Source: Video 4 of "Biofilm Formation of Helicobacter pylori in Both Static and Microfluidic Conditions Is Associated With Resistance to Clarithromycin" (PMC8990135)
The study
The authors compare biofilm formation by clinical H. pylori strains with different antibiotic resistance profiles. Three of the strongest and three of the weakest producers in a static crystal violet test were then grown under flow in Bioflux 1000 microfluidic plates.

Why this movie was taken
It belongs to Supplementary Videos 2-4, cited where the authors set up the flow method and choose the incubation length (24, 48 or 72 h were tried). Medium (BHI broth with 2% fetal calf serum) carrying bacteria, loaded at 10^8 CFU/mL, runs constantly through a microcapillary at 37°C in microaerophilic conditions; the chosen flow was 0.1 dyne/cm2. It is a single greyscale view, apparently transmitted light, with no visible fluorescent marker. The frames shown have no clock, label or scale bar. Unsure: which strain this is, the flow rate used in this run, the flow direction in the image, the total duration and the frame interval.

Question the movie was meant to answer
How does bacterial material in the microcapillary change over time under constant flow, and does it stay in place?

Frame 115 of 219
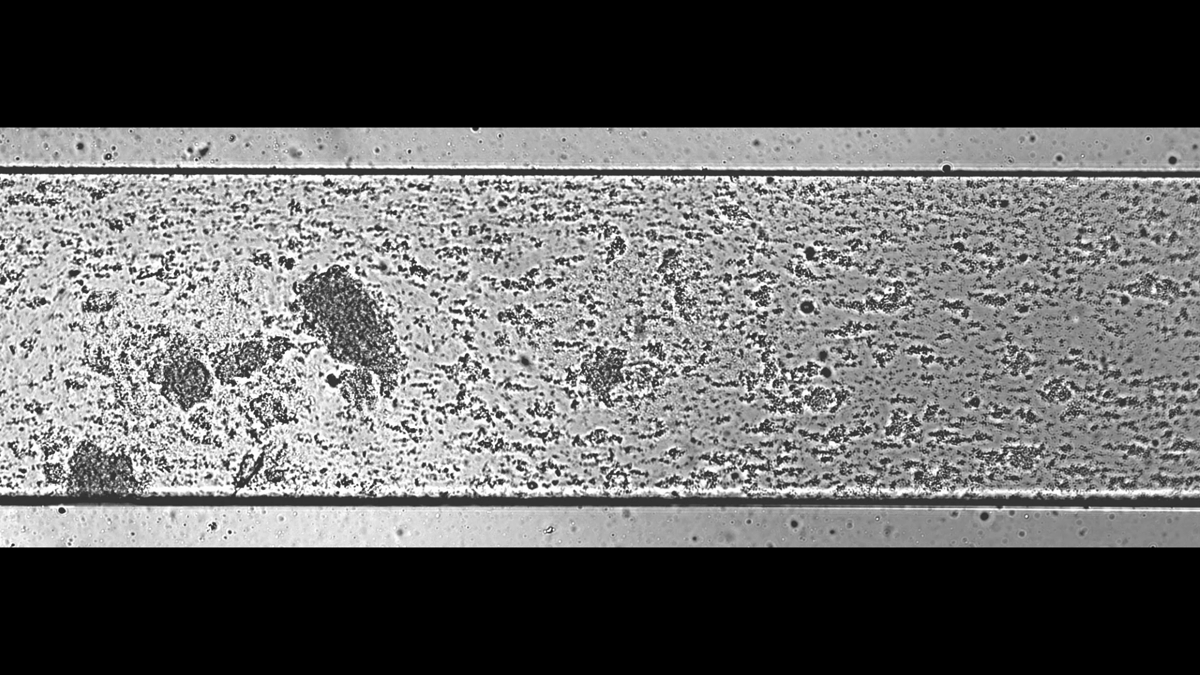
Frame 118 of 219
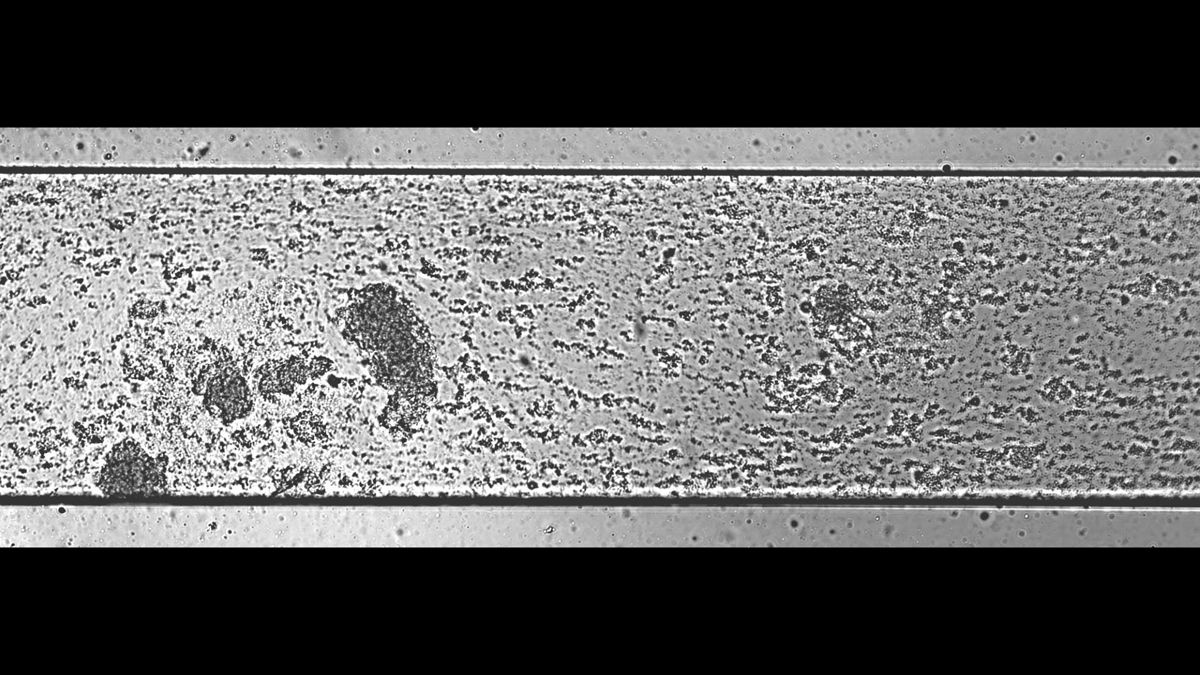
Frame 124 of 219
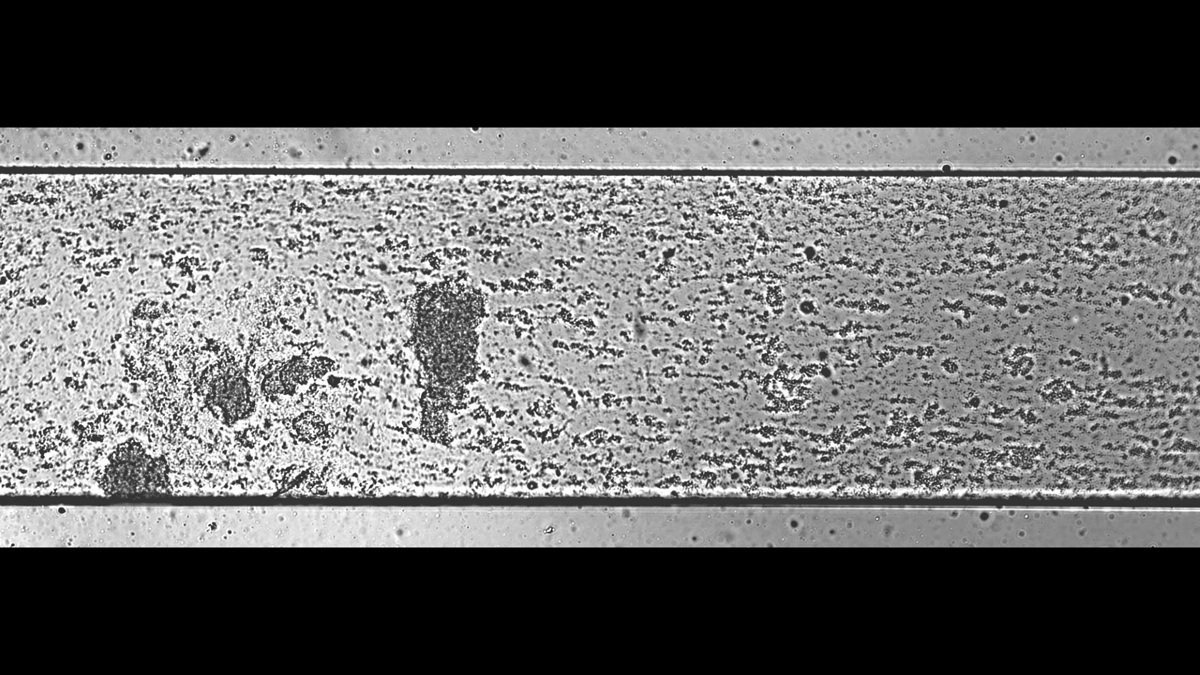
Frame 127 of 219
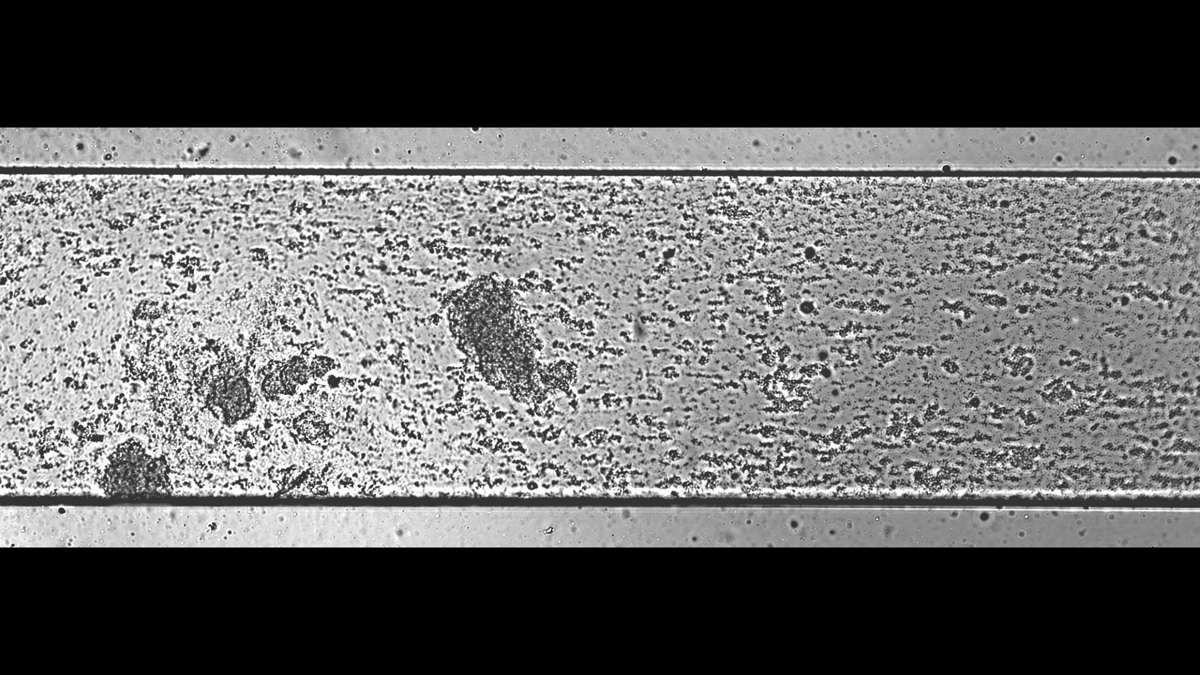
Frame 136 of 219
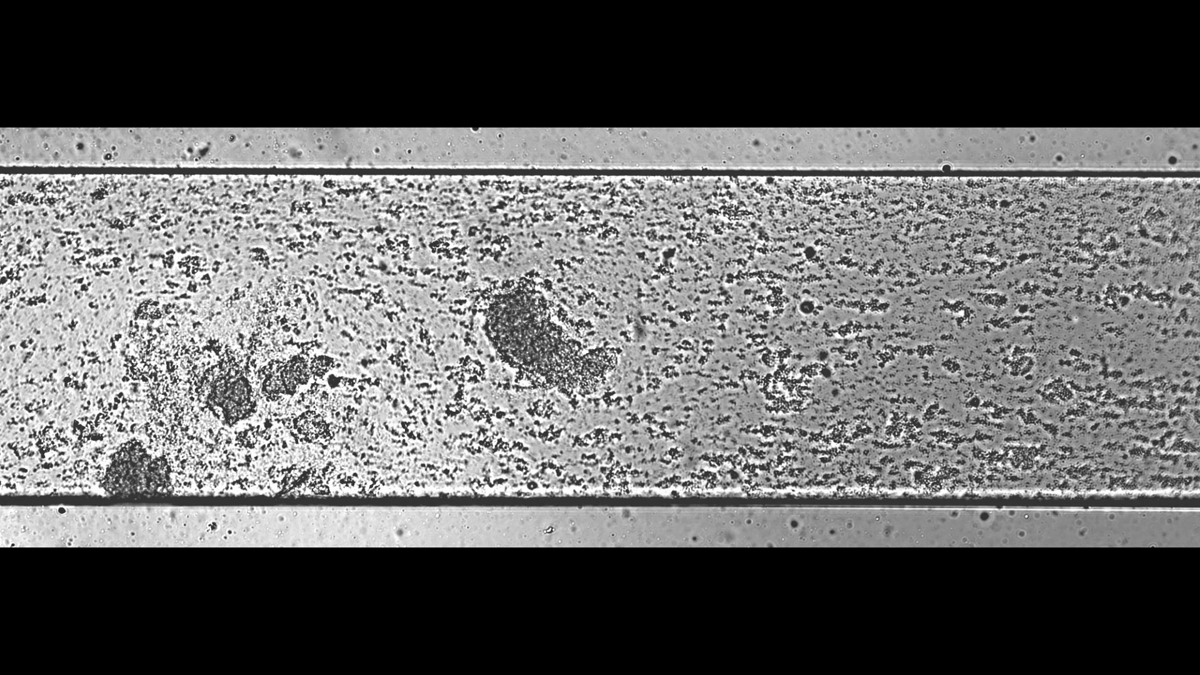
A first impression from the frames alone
A biofilm slab advances by alternating which end grips the floor, without breaking. The frames show one dense mass that translates, swings across the flow, reverses which end leads (mid-channel end by 124, wall-side end by 127), creeps to 136, releases and advances by 142, then brakes. It stays in one piece throughout. Established knowledge: sheared biofilms can behave as viscoelastic bodies and migrate along surfaces. Inference: a few discrete floor contacts fail and re-form in turn, so travel is stick-slip with a changing pivot, and cell-to-cell bonds outlast floor bonds. A velocity profile that is fastest in mid-channel does not by itself explain the reversal of the leading end.

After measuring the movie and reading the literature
Loose biofilm clump lurches downstream, then slows turning
A dense clump of stomach bacteria moved down a flow channel in bursts over 21 still images, probably taken an hour apart, and then slowed while turning with one side lagging; the images do not show it walking by alternating which end holds on, and why it slowed is not established.

The tests that count against the striking reading come first. The claim that the slab advances by swapping which end grips needs three things: one followed body, an end that holds still, and a pivot that changes sides. Internal texture follows the body in 14 of 20 steps, but in neither step of the apparent reversal, 121-124-127. No end was stationary there: the ends moved 57 and 24 px, then 36 and 101 px. Of 7 steps with a usable rotation, none has its pivot inside the slab, and 5 lie just beyond the same, wall-side, end. Two go against one fixed lagging side: the largest jump, nearly pure translation, and 142-145, which turns the other way.

What is seen is a stop-and-go passage. Each picture is shown three times, so the episode is 21 images, probably hourly given the paper's 72 h and 24 h runs (inference). Steps run 43, 9, 43, 55, then 8, 6, 11, then 61, 123, 43, then 13 px or less, while bodies left behind stay within 2 px. The first step was shared by neighbouring clumps. In outline the leading end does reverse, at 124 and again at 127. One mass is likely from its shape, but 'without breaking' is unproven, and mask area later drops.

I also tested my own idea that older growth snags the slab. It fails as a general rule: denser carpet ahead preceded larger steps (Spearman +0.63), and the slab entered the denser patch at 44 px per image. Only 145-151 fits a snag. The cause of braking is therefore open. Why the ends reverse is also untested; a folding tail, rolling or a brief release would all do. The carpet beneath was thinned but not erased (0.218 to 0.178 dark), and part of that change predates the passage, so floor contact is plausible, not shown.

In other movies, slow creep of dense bodies appears in 2 of 3 opened: a small body in Video 2 moved 108 px with its surrounding sheet before vanishing, and a mass in Video 3 crept between two jumps whose identity fails. Alternating ends appear in none.

The paper itself reports detached fragments colliding with microcolonies in these movies, and Figures 3-5 do not show the process. S. aureus masses detach and roll downstream in the same device. What is left as new is the measured path of one H. pylori fragment. Faster imaging with depth and tracer beads would test grip directly.

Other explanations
1. Alternating grip with a changing pivot (about 12%). For: outline lead changes at 124 and 127; the opposite turn at 142-145. Against: 0 steps with one end stationary and 0 of 7 pivots inside the slab; 5 of 7 on the same side. The decisive steps cannot be registered, so it is untested there.
2. Replacement by different masses (about 8%). Excluded for 139-175 by texture; not for the 6 unregistered steps. Against: similar outline and area, no second candidate in view.
3. Steady drift with local flow. Excluded by stops and bursts. At 0.1 dyne/cm2 in a 70 um channel, water should move of order 100 um/s (inference), so a free body would leave between images.
4. Shared flow pulses (about 10% as the main cause). Supported for 1 of 20 steps (115-118). Carpet change correlates with slab steps (Spearman -0.59 and -0.75 without 148 and 151), but both decline with time. Against: left-hand bodies moved 0-1 px in the later bursts.
5. Rolling or 3-D rearrangement. Could explain texture loss; depth not imaged. In-plane rotation suffices for 142-175 (NCC 0.69-0.96).
6. Stage drift or splicing: excluded by fixed debris and bodies.

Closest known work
Nearest opened: PMC6637047 (keyword passages), S. aureus in a BioFlux 1000; microcolonies detach, shed, roll downstream, and unanchored masses pass through. Same: device and detached masses under shear. Left as new: a measured path of one H. pylori fragment, with bursts and a one-sided lag.
PMC1082509 (Rupp et al. 2005; could not be opened; title only, cited in PMC6637047): viscoelastic S. aureus biofilms and rolling migration. Probably closest in concept; unchecked.
PMC8352988 (keyword passages): simulated migration of viscoelastic biofilms in shear; no discrete contacts in the passages read.
PMC11735801 (abstract): attached leaning B. subtilis microcolonies with streamers.
PMC8481357 (abstract): self-propelled Flavobacterium microcolonies; different cause.
No tracked moving H. pylori fragment was found in one search.

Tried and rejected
Patch-ahead versus next-step test: came out against snagging as a general cause. Registration of the reversal at two filter scales, whole and in thirds: failed, while the method found the 124 px, -15.5 degree step. Percentile ends at 133-139 distrusted. First carpet test included fixed debris; replaced by one that masks and regresses it out. Carpet-change correlation not used, shared time trend. Video 3 jumps: identity failed. An earlier statement that Video 2 has no travelling body was withdrawn after tracking. Stick-slip searches returned unrelated friction papers.

